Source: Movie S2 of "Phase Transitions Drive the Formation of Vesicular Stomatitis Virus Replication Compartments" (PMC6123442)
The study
The authors film cells infected with VSV, an RNA virus that copies its genome in the cytoplasm, and examine the physical nature of the inclusions, not bounded by a membrane, where viral RNA is made.

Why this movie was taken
It is the drug-treated companion to a movie of untreated infected cells. Vero cells were infected with a recombinant VSV whose phosphoprotein P, part of the viral replication machinery, is tagged with eGFP (green), which marks the inclusions. Nocodazole, which depolymerises microtubules, was added 1 h before imaging; the caption gives 4 h after infection. Nuclei and cell outlines are not labelled. Single panel: a maximum-intensity projection of live spinning-disk confocal stacks, 2 frames per min for about 30 min; the printed clock runs from 00:00 to 28:30 over 58 time points. An x/y/z axis marker is at lower right; no scale bar is shown.

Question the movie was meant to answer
Without intact microtubules, what do the inclusions look like, and how do their shape, position and number change over time, if at all?

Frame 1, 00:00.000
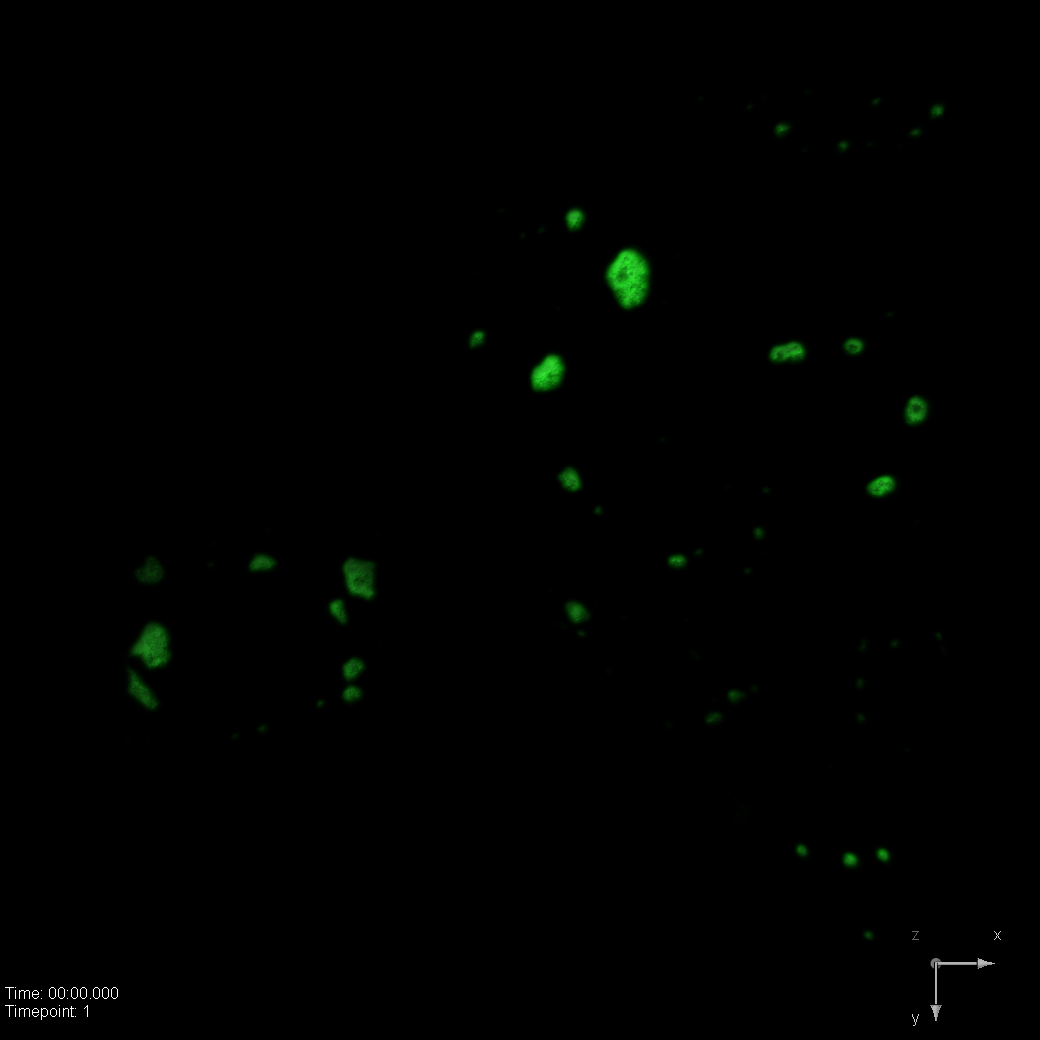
VSV copies its RNA genome entirely in the cytoplasm, using a polymerase (L) that P tethers to the nucleoprotein-coated RNA template. P also keeps new N protein soluble until it wraps nascent genomes [PMC7307139]. In infected cells N, P and L concentrate in inclusions with no membrane, so something else must hold them together. If they are liquid-like, weak multivalent contacts should let them round up, fuse on touching and exchange molecules. Microtubules normally carry cytoplasmic cargo and could move, deform or split such bodies. Nocodazole should have removed these tracks, though no tubulin label confirms it here, so the movie asks which behaviours survive without them.

At the start, about 4 h after infection, P-eGFP is already gathered into discrete inclusions, with little signal in the cytoplasm between them at this display setting. They range from faint specks to a few large bodies, so P is very unevenly shared among them, perhaps through earlier growth or mergers. Many small ones are compact and rounded, but the larger are lobed or angular, and several enclose P-poor holes, some forming rings. The holes may be trapped cytoplasm or excluded material. Inclusions curve around dark areas that are probably unlabelled nuclei. One frame cannot tell a slowly relaxing liquid from a stiffer gel.

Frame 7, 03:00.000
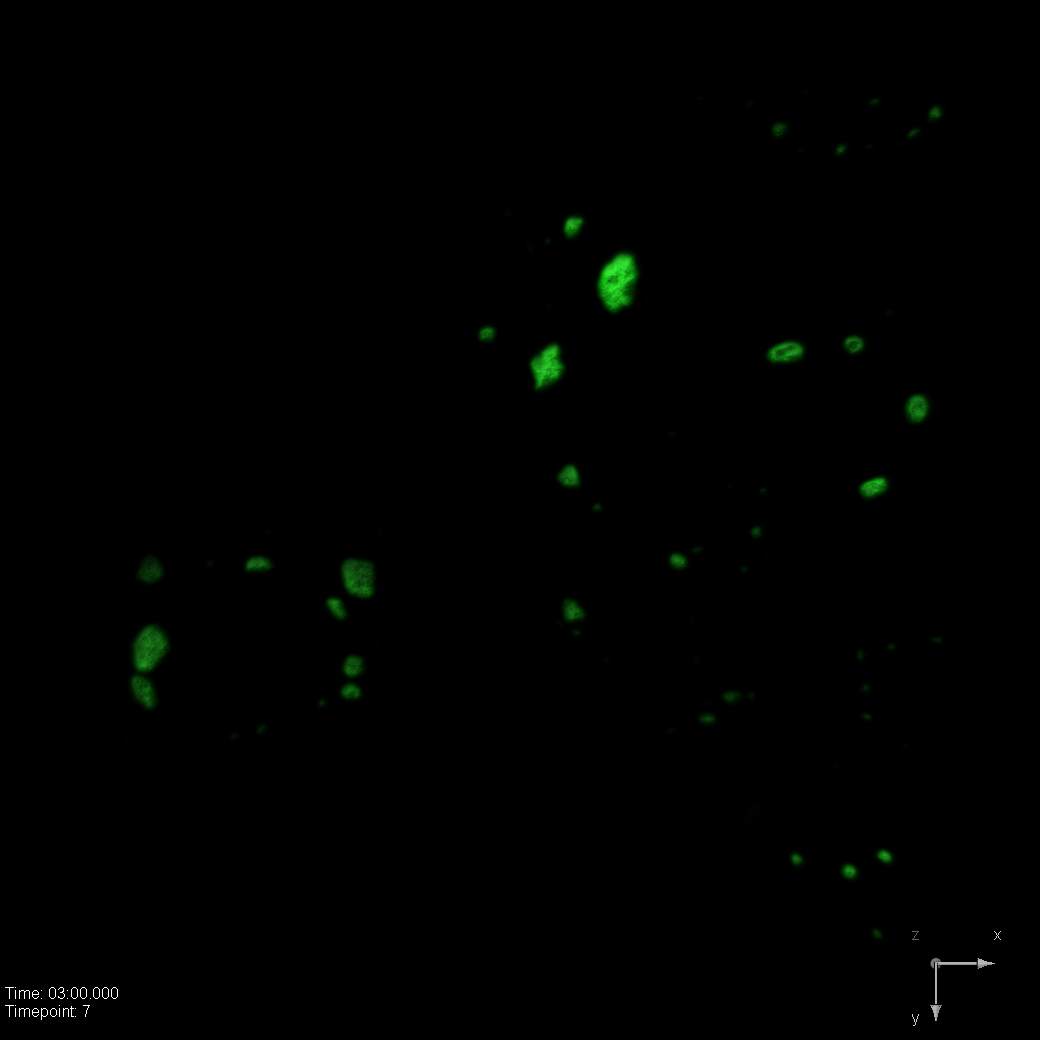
One infected cell is already drawing its inclusions inward, while inclusions elsewhere stay close to where they were without intact microtubules. The four bodies around one dark area, among them the two largest in the field, all move toward its middle, and the area they enclose shrinks by about a fifth in three minutes. In the other groups most inclusions shift only slightly, apart from a distant trio that drifts together. Inward movement from several sides suggests the cell is contracting or rounding up around its nucleus, probably through actomyosin, though neither cell outline nor actin is labelled.

The inclusions are soft enough to change shape meanwhile. One of the two largest goes from compact to diamond-shaped with pointed corners, beginning within the first minute, while its larger neighbour narrows and tilts. Surface tension alone would smooth such corners, so something pulls or squeezes these bodies. In a quieter group, the thin sliver beside a large inclusion shortens and thickens and its neighbour's side point is drawn in, as relaxing liquids would, although rotation in the projection could look similar.

Internal material also rearranges. The inclusion with two P-poor holes now has a single elongated cavity, suggesting that the P-rich bridge between them gave way. No prominent inclusions fuse or split.

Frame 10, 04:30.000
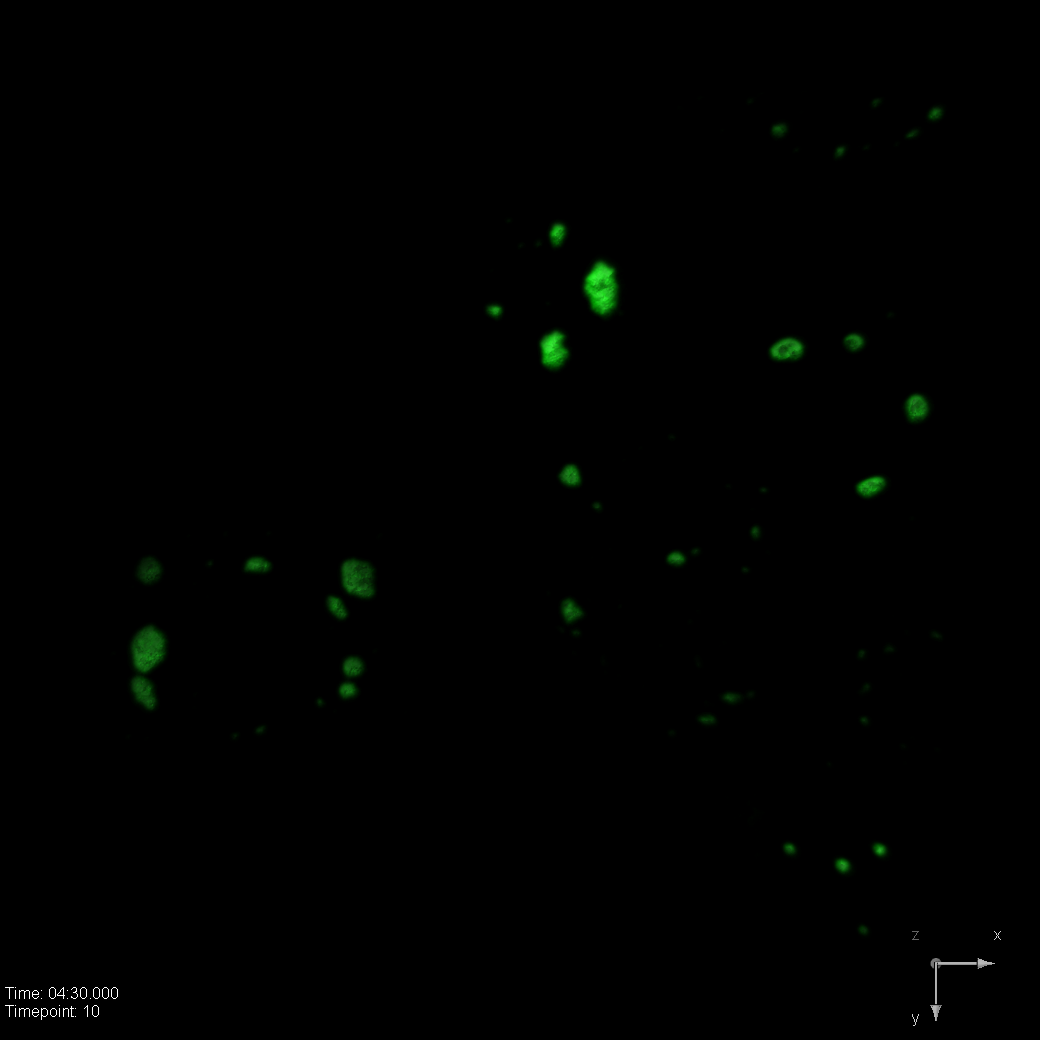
The contraction of the cell holding the two largest inclusions accelerates and carries its inclusions with it. In this group an upper and a lower pair converge: the centres of the largest two come almost a third closer and the clear gap between them closes by about 40%, while spacing within each pair hardly changes. The approach is slower in the first half minute and then quickens. Independent transport would not coordinate the bodies like this. In other cells nocodazole releases GEF-H1 from microtubules, activates RhoA and makes cells round up [PMC7399486], a plausible cause here; VSV matrix protein also rounds cells by itself [PMC4474437], and tilting could look similar.

Both large inclusions deform as they are carried: the diamond-shaped one loses its lower point and gains a notch, and the largest becomes more lobed and its hole fades. In the neighbouring group, the elongated cavity becomes rounder, consistent with liquid relaxation or with turning in the projection. Other groups scarcely move, apart from a small shared drift of the distant trio. No prominent inclusions have fused.

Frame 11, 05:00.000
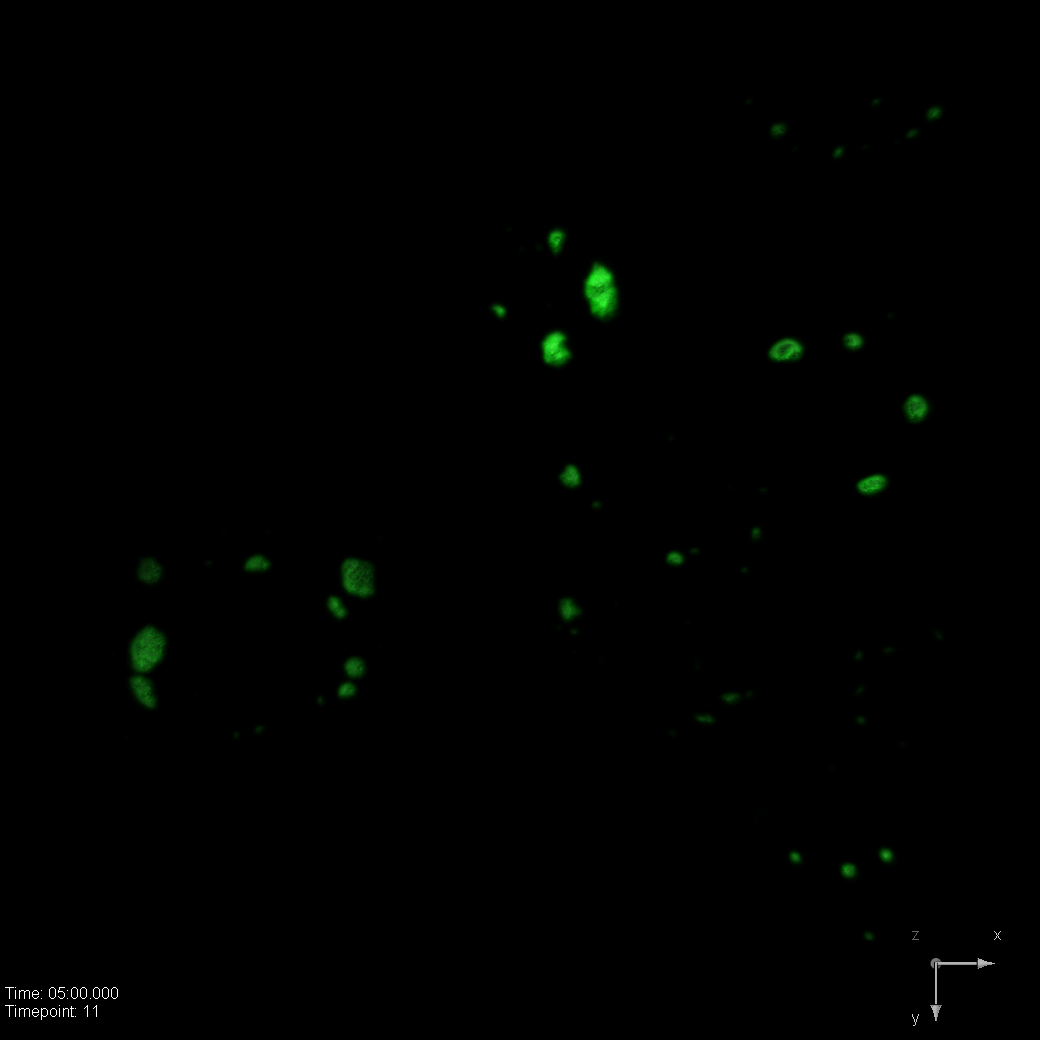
The cell holding the largest inclusions keeps drawing inward, and the distant trio shifts as a unit. In the first group, the uppermost inclusion moves down, the leftmost moves inward and the notched body edges up, so the gap between the two largest narrows slightly further. This convergence from several sides fits contraction of the shared cytoplasm, probably by actomyosin, though tilting or rounding of the cell remains possible. The trio and a faint companion move together with their spacing preserved, undoing their drift of the previous interval and returning almost to where they were at 03:00. This back-and-forth suggests that their cell or its cytoplasm shifts in bulk. Most other inclusions barely move, so it is not stage drift.

The inclusions still yield locally: the uppermost becomes a teardrop whose point leads its movement toward the others, the leftmost thins, the notch deepens and the largest gains a pointed tip. A leading point suggests the body is pulled or squeezed forward rather than dragging a tail. The neighbouring ring's cavity is again a narrow slot, so its earlier rounding was not sustained liquid relaxation. No prominent inclusions fuse or split.

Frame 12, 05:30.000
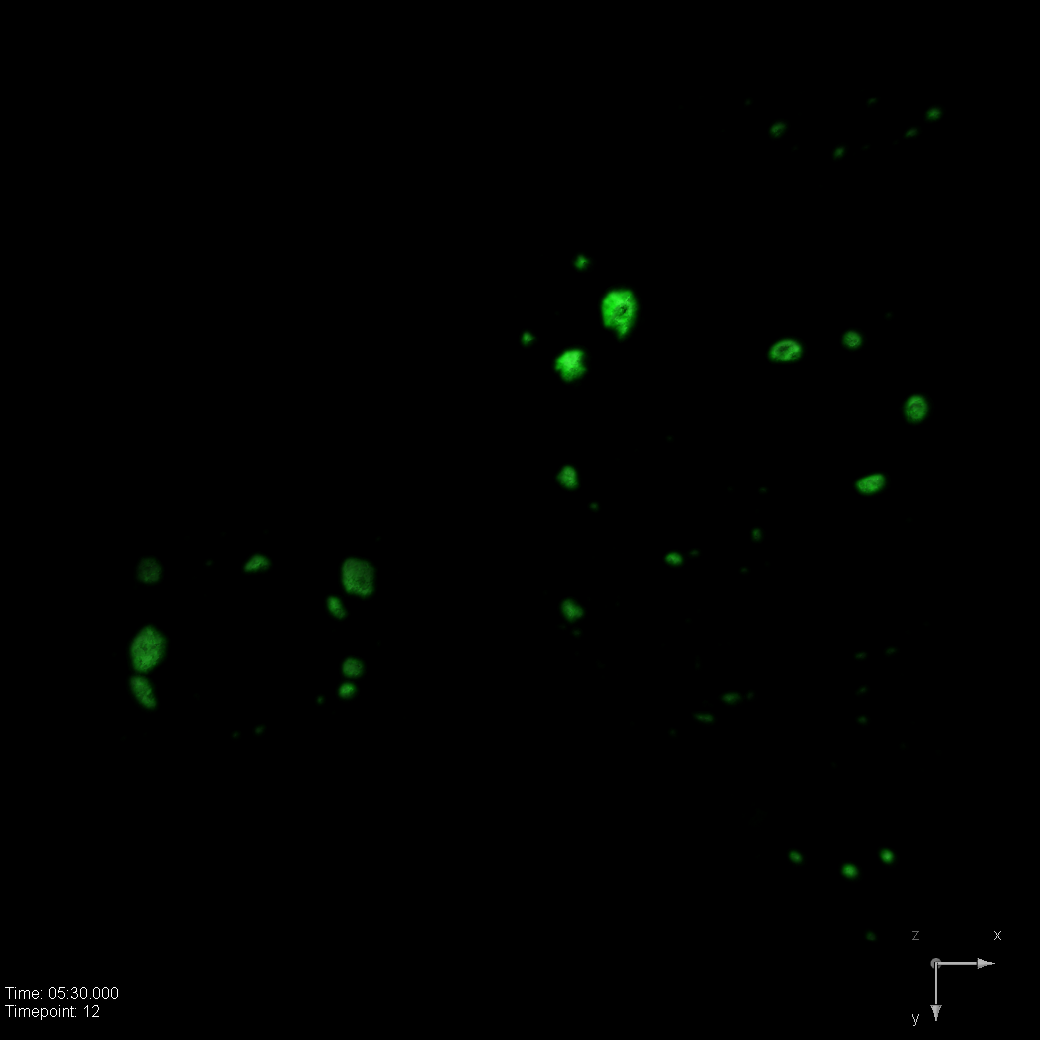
The cell holding the largest inclusions snaps inward from one side. Within this single half minute all four bodies of its upper group shift together, each at least five times as far as in the half minute before, while the inclusions lower down and in other groups hardly move. The two outer ones travel almost twice as far as the notched body, so the group compresses as it moves and encloses nearly a fifth less area. This abrupt common step replaces the slow convergence from several sides and suggests that a strained cell edge suddenly lost its grip and retracted, probably under actomyosin tension; adhesions are not labelled, and rapid rounding or tilting remains possible. Directed transport of each body is less likely, since microtubules should be depolymerised.

The inclusions deform or turn as they are carried. The largest becomes shorter and broader, its P-poor hole reappears and a tail points along the direction of travel, while the notched body becomes ragged. The uppermost looks less than half its former size and the leftmost about a quarter smaller, perhaps turned end-on or partly outside the imaged depth, so this need not be loss of P. The distant trio has paused, and the gap between the two largest barely narrows, without fusion.

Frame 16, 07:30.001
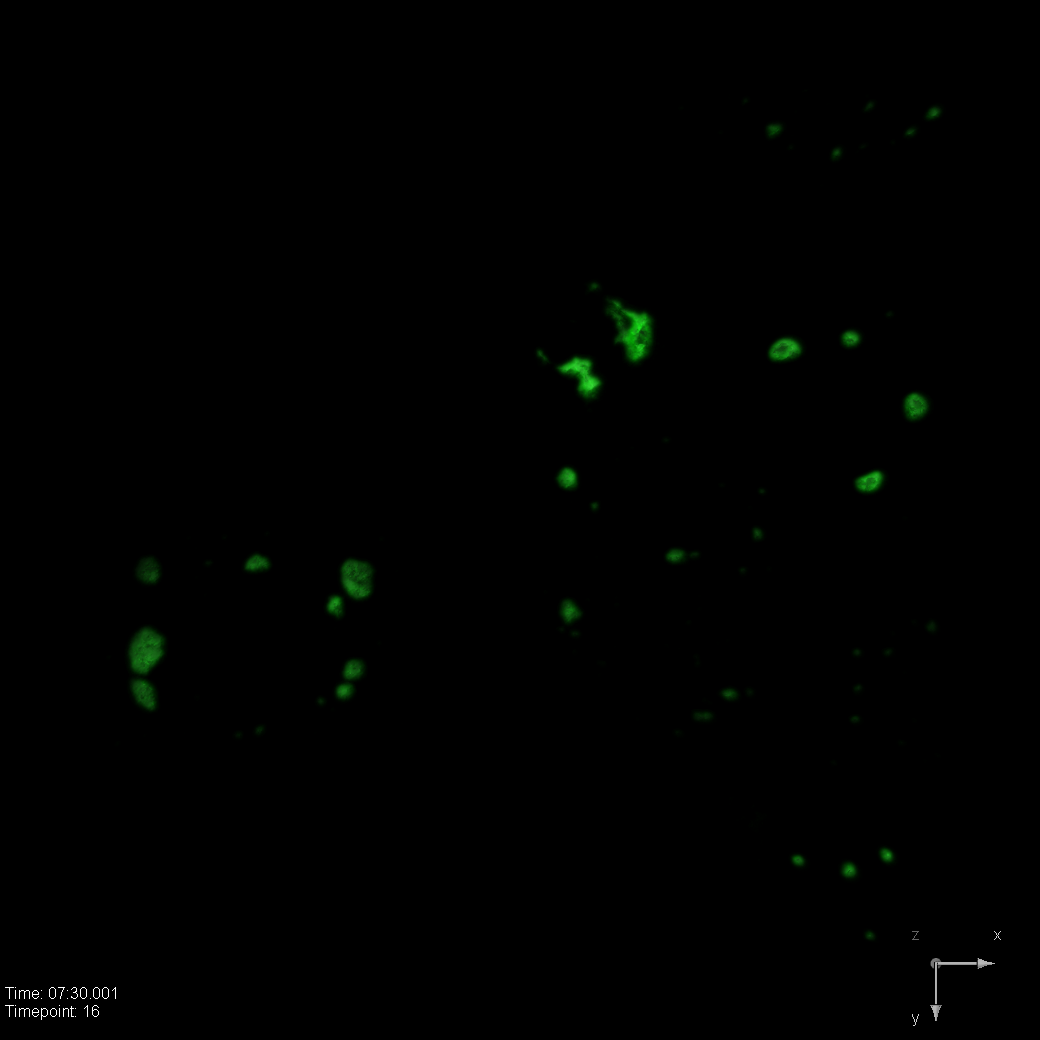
Forces in the retracting cell now pull its two largest inclusions out of shape faster than they can round up. All four bodies of that group keep moving toward the lower inclusions, more slowly by the end. The largest draws out a frayed tail behind it, first as a corner, then a strand, and its interior opens into several P-poor gaps. The notched body thins to a neck between two lobes, still joined. The leftmost body becomes a streak roughly parallel to the tail, suggesting shared shear or stretch, perhaps from actomyosin-driven cytoplasmic flow. Tethering of the trailing ends, or rotation in the projection, could contribute.

The bodies yield and remain mostly cohesive, as a viscous liquid or soft gel might. By contrast, the nearest lower inclusion rounds up, consistent with surface tension where stress is low. In the neighbouring group, the ring persists and the lowest inclusion shows a clearer P-poor centre. Other groups change little under the same drug, so the distortion is local to this cell. No prominent inclusions fuse or clearly split.

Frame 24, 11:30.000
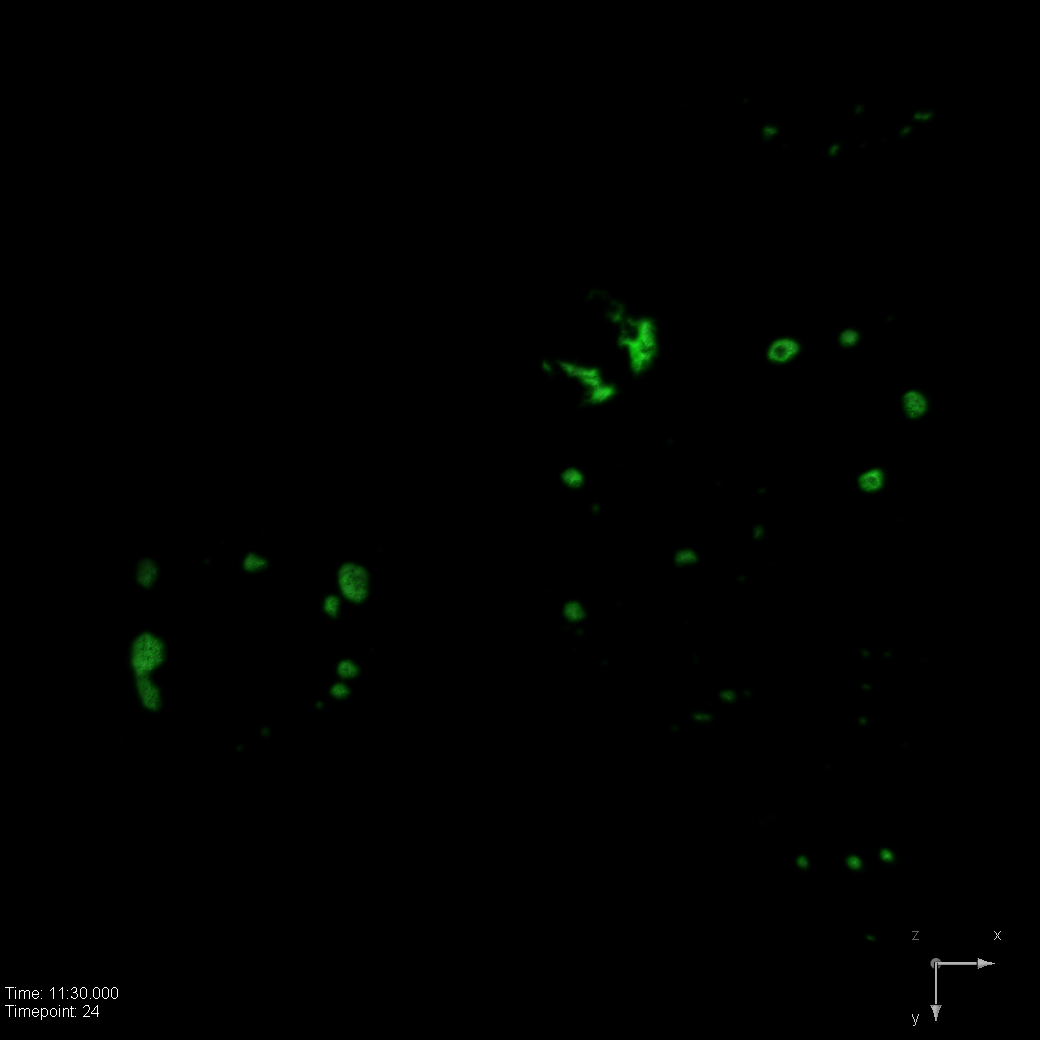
Inclusions now make contact and probably fuse without intact microtubules, the first sign of this in the movie. In the quiet group beyond the retracting cell, a large inclusion and the one just below it close their gap by about 9:30 and stay joined through a narrow waist. Overlap in projection could mimic this, and the waist has not filled after two minutes, so any fusion is slow or incomplete. Near the middle of the field, a small inclusion and its faint companion become one elongated, bent body by about 9:30, then shorten, as coalescing droplets would. Local jostling or cytoplasmic flow could supply such encounters without motor transport.

Surface tension also probably rounds the neighbouring ring and its lowest companion, whose cavities become clearer. In the retracting cell, stress still dominates: the group creeps on slowly, the largest body's tail frays into faint, patchy strands, and the notched body is drawn into a spike with a barely connected lower lobe.

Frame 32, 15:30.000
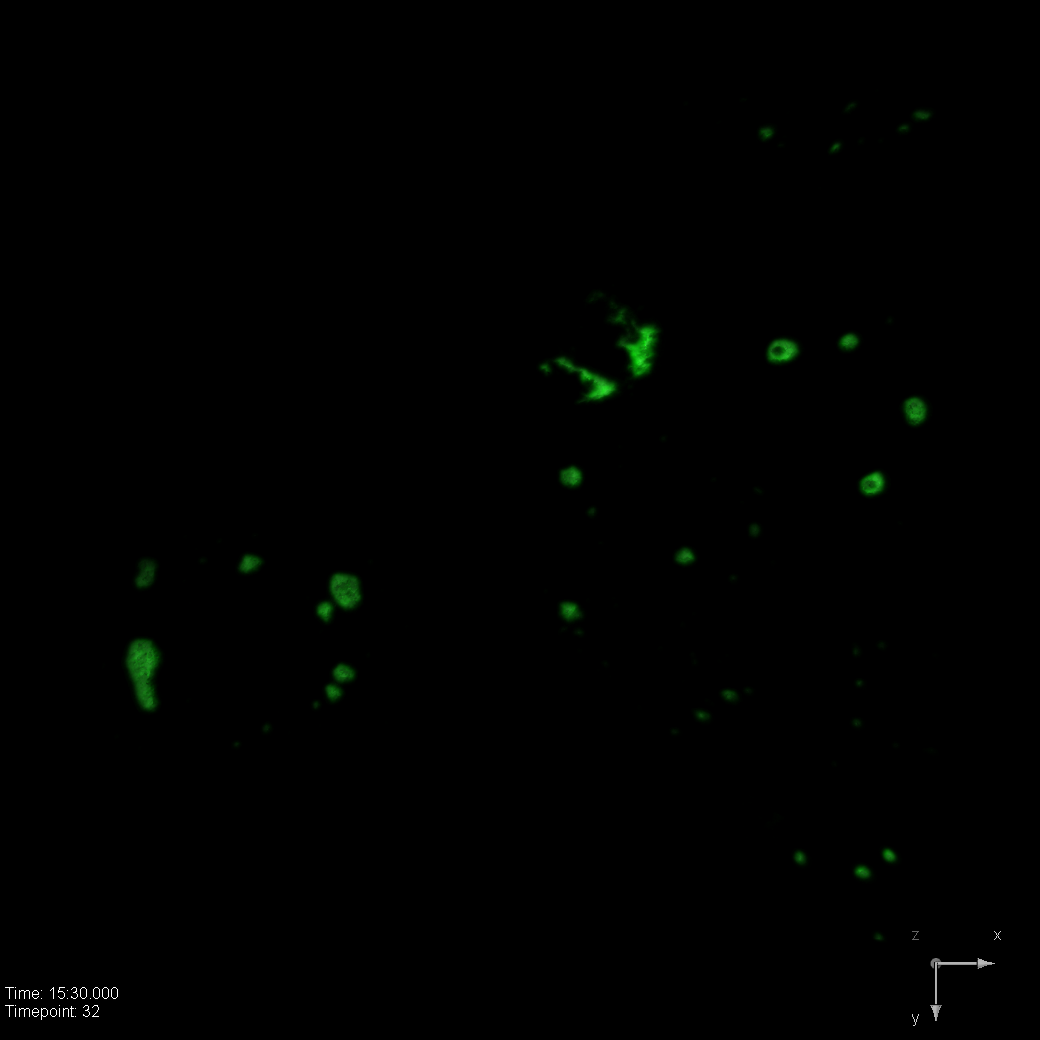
Two earlier joins now behave as liquid coalescence, which strengthens the case for fusion without intact microtubules. In the quiet group the joined pair's waist fills early in the interval, mostly by about 13:30, leaving one smooth club-shaped body. Near the middle of the field, the small body that took in its faint companion goes further: twice as long as wide soon after joining, it is now nearly round. Surface tension probably does both, drawing P-rich material into the neck and then shortening the whole body. The large club is still far from round six minutes after contact, as expected if bigger droplets of a viscous liquid relax more slowly, though confinement could also hold it. Overlap in projection is unlikely for the small body, because the product became compact. Nearby close pairs in the quiet group stay distinct, and most of this group drifts together slightly, probably with its cytoplasm.

In the retracting cell, bulk travel has nearly stopped but the distortion persists. The notched body's spike thins into a beaded strand, while its lower lobe becomes broadly continuous with it again, so that near-split reversed. The largest body stays ragged, perhaps held by residual stress or gel-like stiffness.

The distant trio no longer moves as a unit: its middle inclusion shifts separately, a local displacement that does not require microtubules.

